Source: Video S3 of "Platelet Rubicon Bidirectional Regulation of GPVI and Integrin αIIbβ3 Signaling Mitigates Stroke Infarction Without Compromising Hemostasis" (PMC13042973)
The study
The authors use mice lacking Rubicon only in megakaryocytes and platelets, compared with wild-type (WT) mice, to test what this protein does in platelet activation, haemostasis, thrombosis and stroke.

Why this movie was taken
It is the WT control in an in vitro flow assay at low shear. Freshly drawn, heparin-anticoagulated whole blood from a WT mouse, labelled with mepacrine (a fluorescent dye used here to show platelets; shown in grey, brighter means more signal), is perfused over a collagen-coated surface in a microfluidic channel at a shear rate of 300 s-1 for 5 min. It is imaged on an inverted fluorescence microscope with a 20x objective. Single panel; the usable first and last frames show no clock, scale bar or label, and the frame interval and flow direction are not given. The file is identified from its caption; the frames alone cannot separate it from the matching knockout movie (Video S4).

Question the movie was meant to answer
What do platelets in WT blood do on a collagen surface under low-shear flow, where, and how does this change over time?

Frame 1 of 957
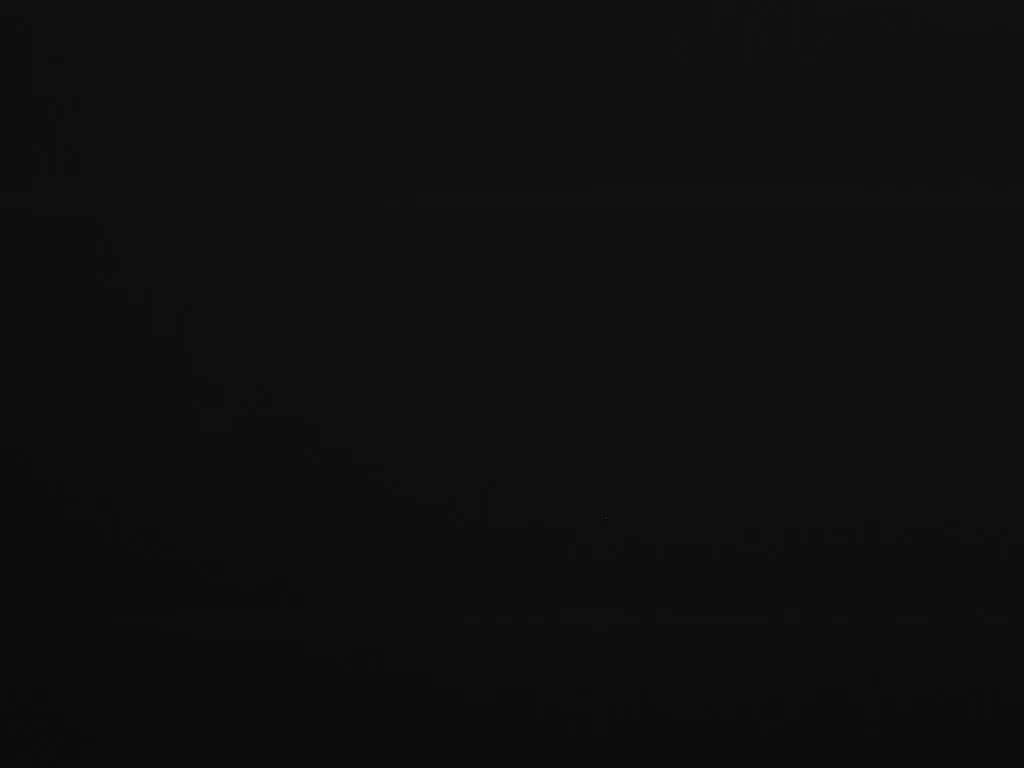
Platelets in flowing WT blood are about to meet collagen, the matrix protein that a vessel wall exposes when it is injured. Red cells normally crowd the centre of the stream and push platelets toward the wall. There, von Willebrand factor bound to collagen can slow platelets through GPIb, although at 300 s-1 integrin α2β1 and GPVI can hold collagen with less help from it than at arterial shear. GPVI signalling through Syk and PLCγ2 raises calcium, releases ADP and thromboxane A2, and activates integrin αIIbβ3, so that fibrinogen and von Willebrand factor link newcomers to attached platelets. Heparin restrains thrombin, so the assay mainly probes collagen-driven adhesion and aggregation. These platelets still contain Rubicon, known elsewhere as a regulator of autophagy, and set the reference for the knockout.

No platelet has visibly settled on the collagen yet: even strongly brightened, the field holds only a faint, smooth background without cell-sized mepacrine spots. The surface therefore appears to be at baseline, probably before labelled blood arrives or before the first captures, though a single frame cannot show whether blood is flowing. The two faint straight bands could be channel edges or a recording effect, and I would not read them as platelets.

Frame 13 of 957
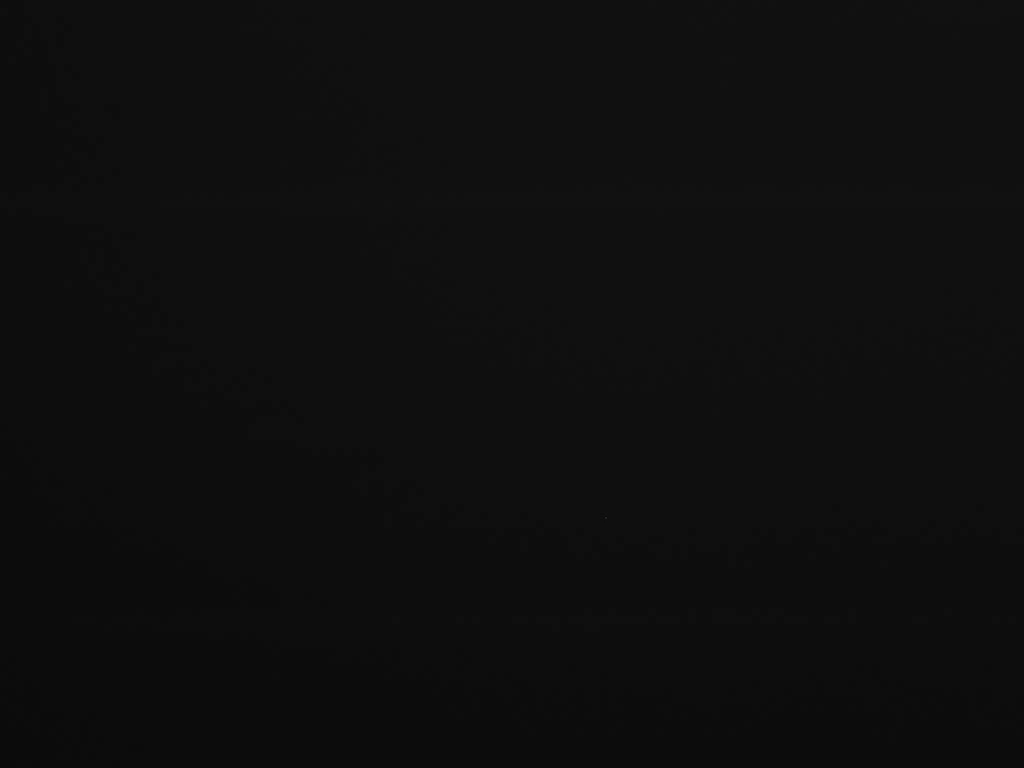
The collagen surface is still bare: no platelet has visibly attached, and no cell-sized mepacrine signal appears and stays in place through frame 13. The slight shifts in the faint background are no larger than compression flicker, so they do not indicate adhesion or platelet transit.

This is a short wait. If the 957 frames span the whole 5 min perfusion evenly, only about 4 s have passed, though the interval is not given. Platelet capture by collagen can begin within seconds of contact, so the empty surface most likely means that labelled blood has not yet reached this field, or has only just done so. Platelets crossing too quickly or too dimly to register remain possible. The absence of signal therefore says nothing yet about how well these WT platelets bind collagen. The two straight bands have kept their position, which fits fixed channel edges or a recording effect better than cells.

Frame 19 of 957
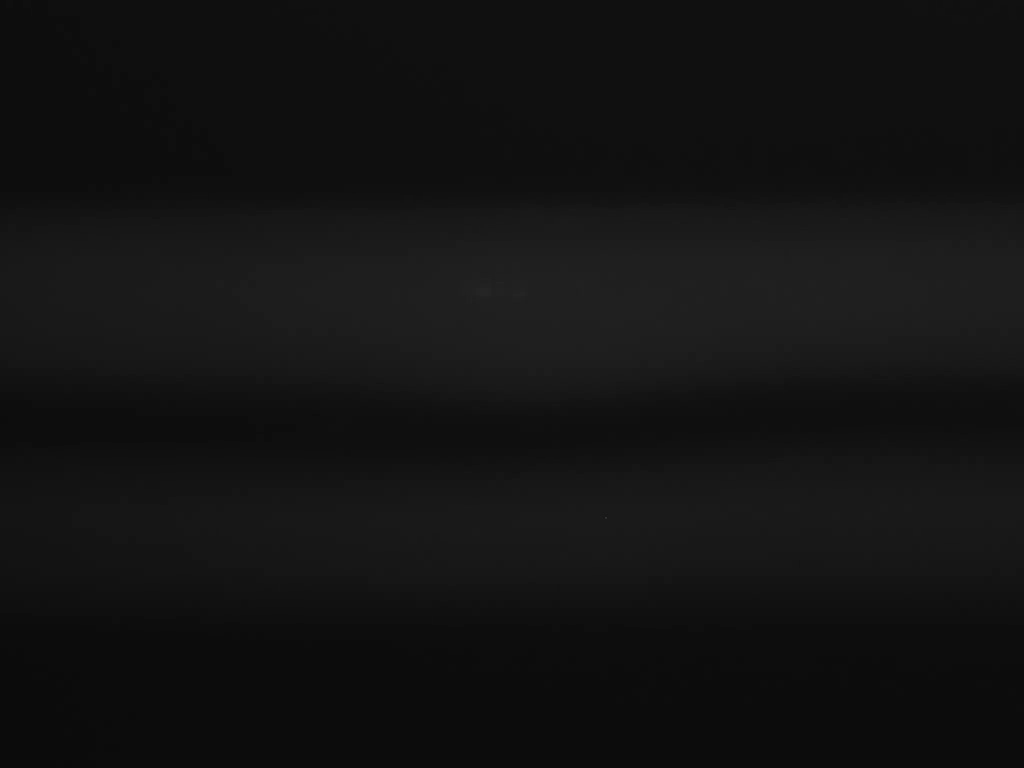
Labelled WT blood now reaches the collagen, so platelets can begin to sample it. A diffuse mepacrine glow first appears as one stream along the length of the channel. A second, dimmer stream joins it one frame later, and both widen. Their outer limits match the two faint straight lines, which strengthens the case that these are the channel edges. The dark strip narrowing between the streams is probably buffer that blood has not yet displaced. The front fills the visible length too quickly to show flow direction.

The glow itself is not adhesion: it probably combines free dye with labelled platelets and leukocytes that are blurred by motion or out of focus. A small pair of brighter spots in the stronger stream holds its position from frame 16 to 19 against the flow. These may be the first platelets held by collagen receptors, but a fixed particle lit by the dye remains possible. Spreading, activation and aggregation are not yet evident.

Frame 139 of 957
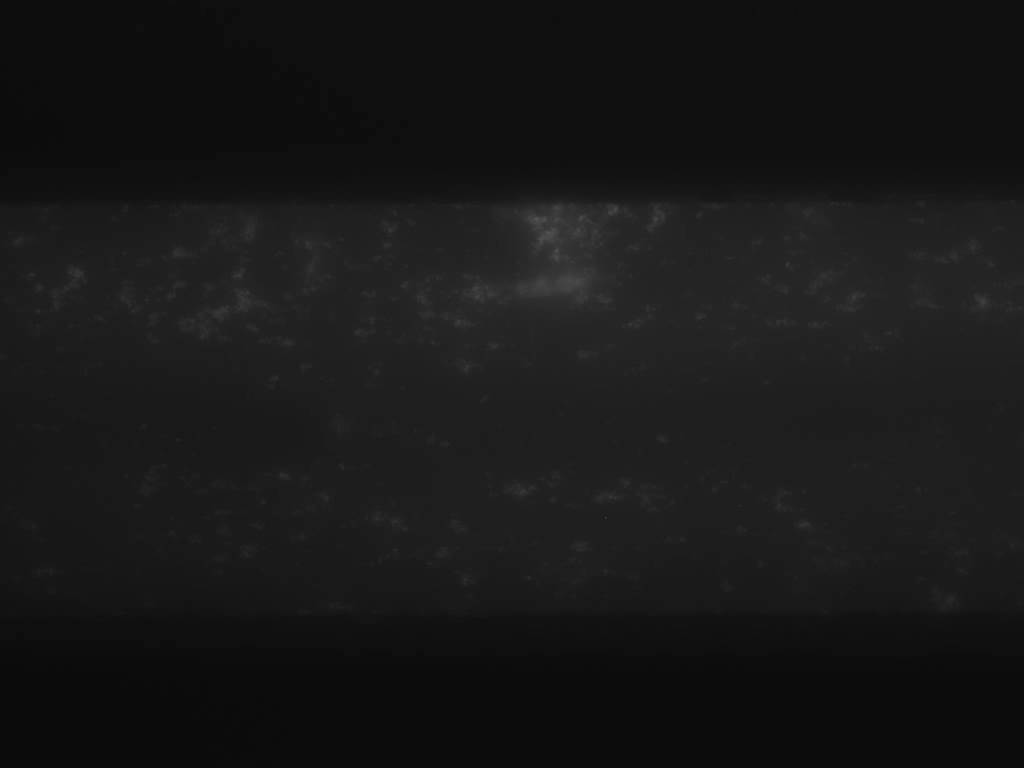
WT platelets are now adhering to the collagen and gathering into small aggregates. Blood closes most of the central gap by frame 39, a few blurred fixed spots are already held near the channel wall, and many mepacrine spots are resolved by frame 59. The channel edge itself sharpens between about frames 39 and 55, so refocusing reveals part of this population and the true moment of first capture is uncertain. After that the edge stays equally sharp while the spots' contrast about doubles by frame 139, so platelets are being added. Such growth, largely in place with new spots filling in between, fits collagen capture through α2β1 and GPVI, followed by recruitment through released ADP, thromboxane A2 and activated αIIbβ3, though these signals are not visible here.

Adhesion is patchy: the half that received blood first is the more populated, its largest aggregate builds against the channel wall, and the midline stays sparse. Since blood reached the midline only slightly later, uneven collagen or local flow probably contributes. The early spot pair marks the site of a growing elongated deposit, which favours adhesion, perhaps seeded on a surface irregularity. The round spot near the midline stays put but weakens to a faint patch, so it does not behave like a growing aggregate.

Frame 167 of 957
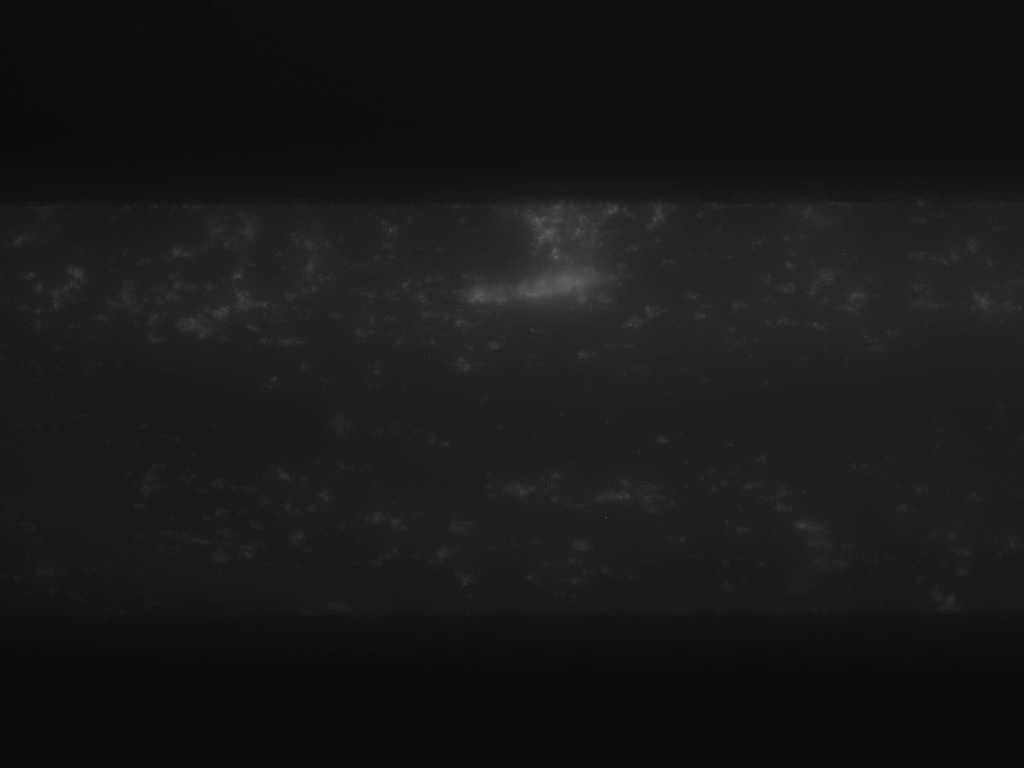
Platelet accumulation is now concentrating on one established thrombus rather than spreading evenly over the collagen. The elongated deposit brightens steadily, fastest towards frame 167, and links with the small aggregates at one end into a nearly continuous ridge along the channel axis. Its soft halo suggests that platelets are stacking above the focal plane. Most other aggregates, including the wall-side one, change little, apart from slight brightening of a few in the sparser half, and the midline remains nearly bare.

This pattern fits a shift from collagen capture to platelet-platelet cohesion. Activated αIIbβ3 on the deposit could bind newcomers through fibrinogen, while ADP and thromboxane A2 persist in sheltered flow around it; these steps are inferred. Mepacrine concentrates in dense granules and can be lost on secretion, so the rising signal more likely reflects added platelets than granule release. Trapped leukocytes, which also take up the dye, could contribute. No large piece visibly breaks away.

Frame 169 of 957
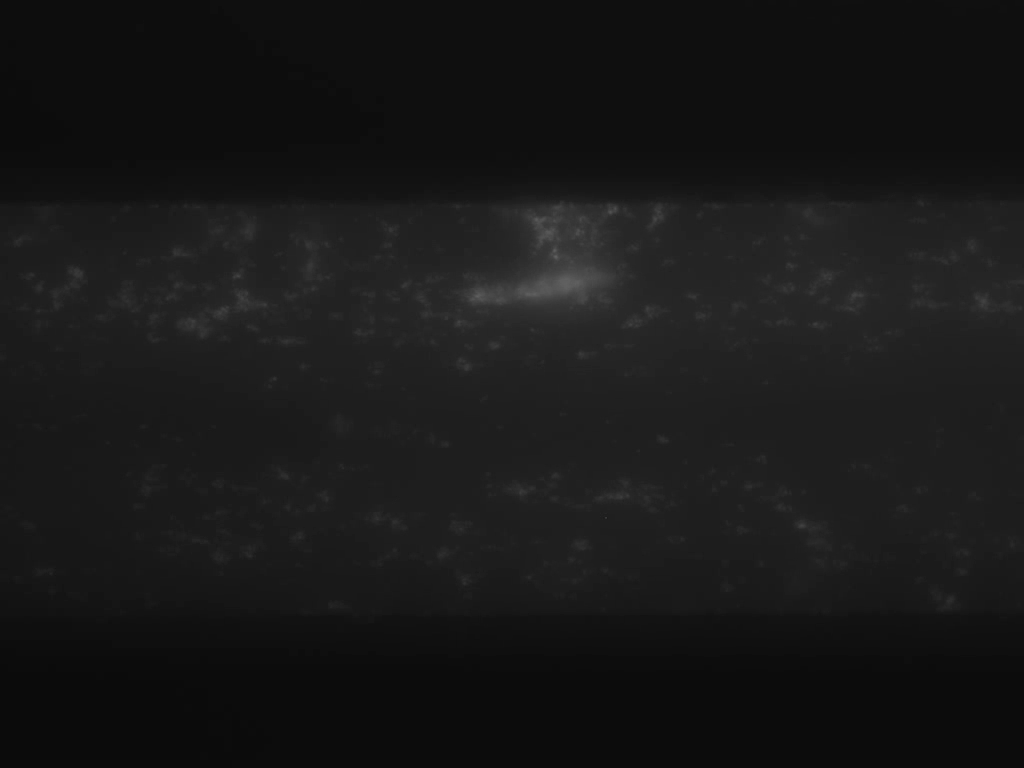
The platelets hold their attachments over this very short step, about half a second if the movie spans the 5 min evenly. The elongated thrombus, the wall-side aggregate and the scattered small aggregates all keep their positions and outlines, and the midline stays sparse. No aggregate visibly rolls, detaches or sheds a piece, so α2β1, GPVI and αIIbβ3 bonds are probably carrying the load at this shear.

The elongated thrombus goes on gaining mepacrine signal even here, by about 2%, at the same pace as in the steps just before. The small aggregates gain only about 1% in contrast. Focus appears steady, so the thrombus's rise more likely reflects platelets still joining it than an optical change, and its lead over the rest of the surface is still widening. This step is too short to show where on the thrombus the newcomers settle.

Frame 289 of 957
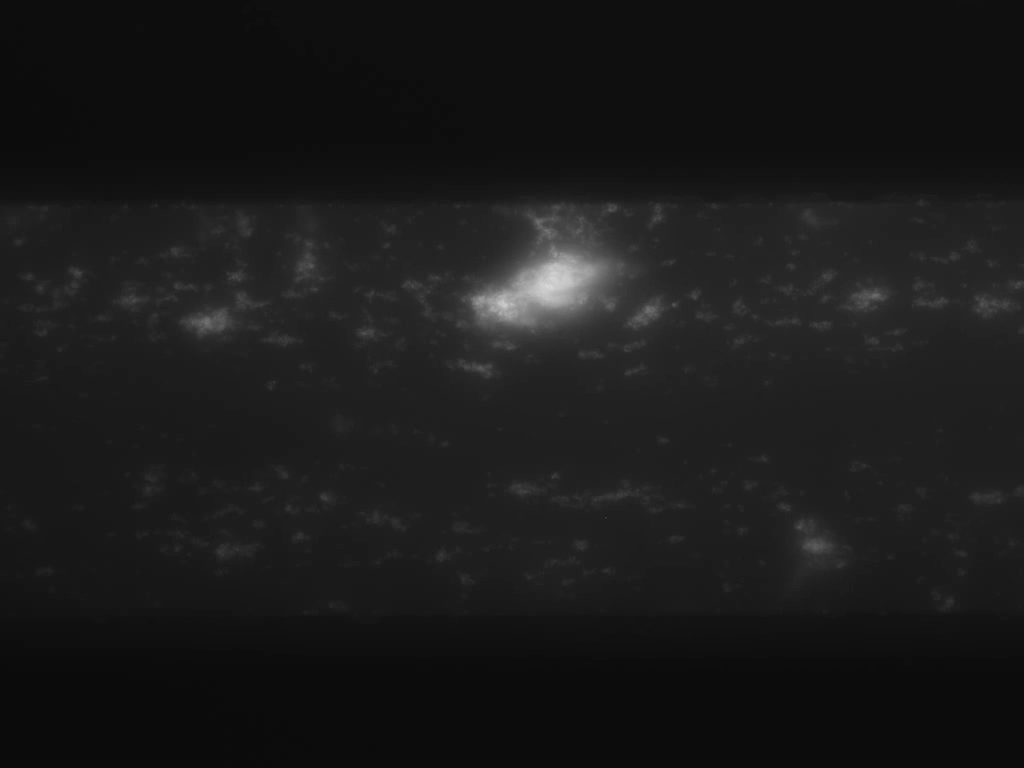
Platelets are now building the established deposit into a bulky thrombus, mainly by adding to its sides and top. The thin ridge widens steadily, mostly toward the midline, and its mepacrine signal and halo rise throughout. The αIIbβ3-fibrinogen cohesion and ADP/thromboxane feedback proposed earlier would explain why an existing platelet mass keeps outgrowing bare collagen.

Growth is not limited to that site, which qualifies my frame 167 note: a cluster in the sparser half gains a bright core and halo from about frame 209, and several small aggregates in the fuller half become denser. Some of these look more compact or stretched along the channel, while faint spots between them dim. This could reflect myosin-driven contraction, alignment by flow or loss of weakly held platelets, though bleaching could also dim single cells. The wall-side aggregate gains little, the midline stays sparse, and the main thrombus loses no visible large piece.

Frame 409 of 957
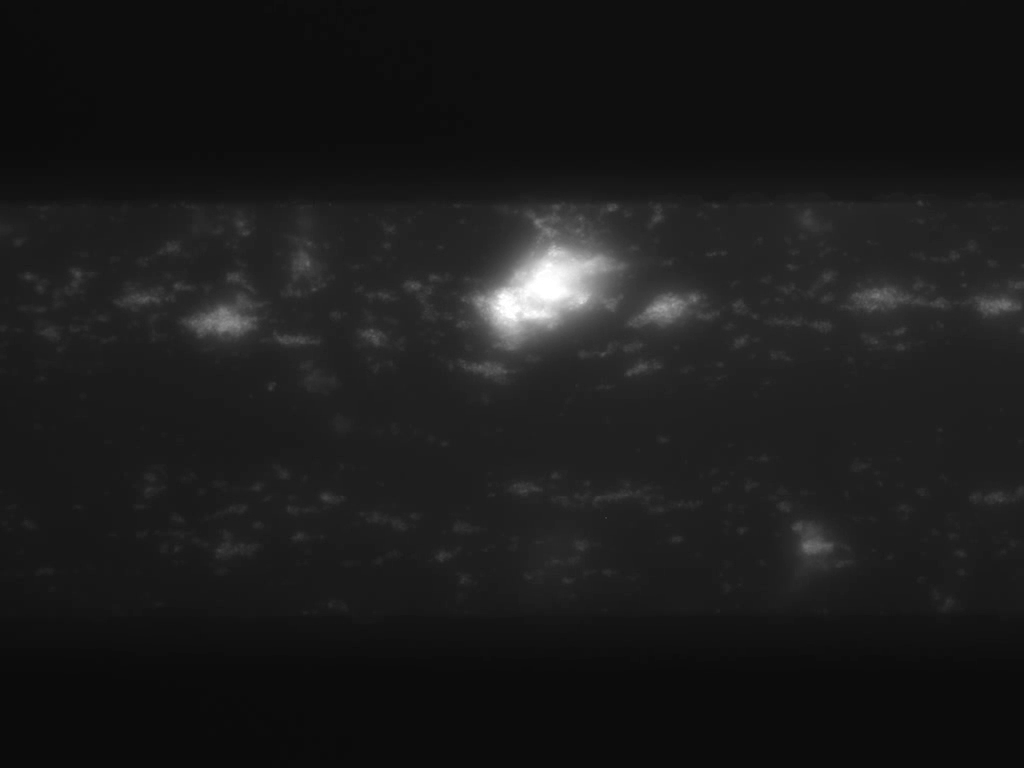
Platelets keep joining masses that already exist, and the WT response is splitting into a few growing thrombi among many stalled deposits. The main thrombus thickens steadily and its midline-facing flank fills out, giving a broad, irregular mass. Its mepacrine core is now near saturation, so brightness may understate further stacking.

Its tapered neighbour also enlarges, mainly away from the thrombus, while aggregates farther along the same half, on both sides, become denser or longer. Released ADP and thromboxane A2 are carried mainly downstream, so the thrombus alone is unlikely to drive growth in both directions. Each aggregate probably sustains its own αIIbβ3-mediated recruitment, perhaps along a collagen-rich band.

In the sparser half, the bright cluster gains more than half again in mepacrine signal until about frame 370 and only then levels off, while most small deposits barely change. Faint, blurred patches emerge there and near the midline, possibly loosely held platelets above focus. The main thrombus sheds no visible large piece.

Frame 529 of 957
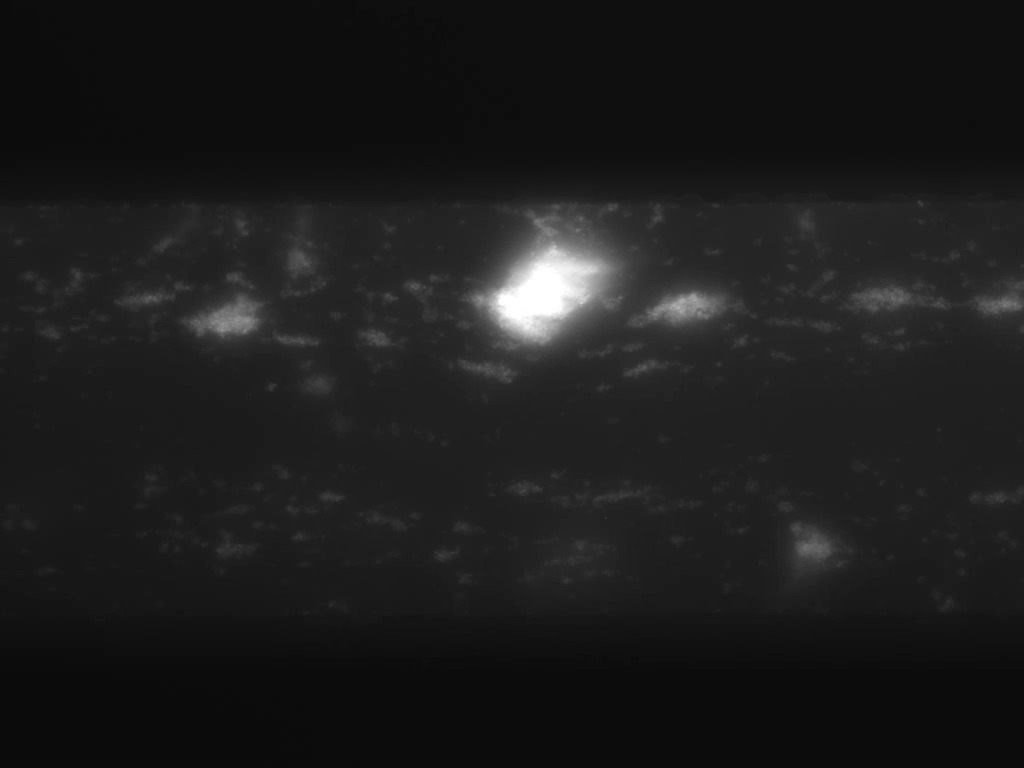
WT platelets are now packing the main thrombus more densely rather than spreading it over new collagen. Its mepacrine core fills in and saturates more widely, while the overall footprint hardly grows and one end draws in slightly. Continued αIIbβ3-mediated stacking, together with myosin-driven contraction pulling on fibrinogen links, would explain this, but saturation prevents me from separating added platelets from compaction.

The tapered neighbour keeps lengthening away from the thrombus, and the large aggregate on the thrombus's other side becomes denser at the end facing it. Both changes, along with a slight shift of thin strands beside the thrombus, point toward the same end of the channel. That end may be downstream, where drag stretches aggregates and sheltered flow retains ADP and thromboxane A2, but flow direction remains unproven.

The sparser-half cluster resumes modest growth: its separate lobes merge into a broader triangular mass, so its plateau was temporary. Blurred patches strengthen gradually there and near the midline, while most small deposits remain stalled.

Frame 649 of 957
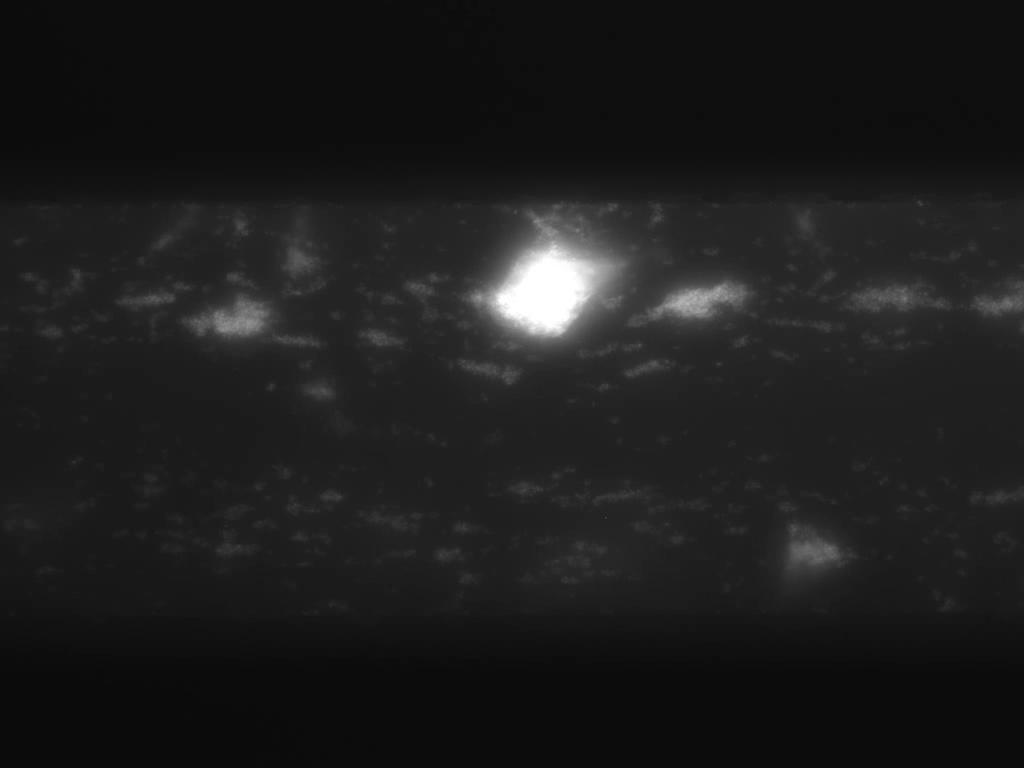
The platelets are packing the main thrombus into a blunter mass while other aggregates grow lengthwise. Its mepacrine core becomes almost uniformly saturated, and only its trailing, midline-facing corner recedes slightly; the flank facing the channel wall and the corner facing its tapered neighbour fill in, so its outline grows by about 5-10% overall. Rounding around a denser core may reflect compaction by myosin IIA pulling through αIIbβ3 on fibrinogen, flow moving platelets from one corner to another, or capture on the sheltered sides, and saturation hides which dominates.

The tapered neighbour, the large aggregate on the thrombus's other side and the sparser-half triangle all extend toward the same end of the channel. This agreement across both halves strengthens the idea that this end is downstream, with drag pulling platelets into tails and sheltered wakes favouring capture.

From about frame 549, faint blurred streaks of mepacrine signal begin to cross the field one at a time, each lasting a frame or so, whereas no comparable streak appeared earlier. They are probably small aggregates or leukocyte clumps carried by fast flow above the surface, perhaps shed upstream. Near the midline, one blurred patch sharpens and shifts slightly downstream. Most small deposits remain stalled.

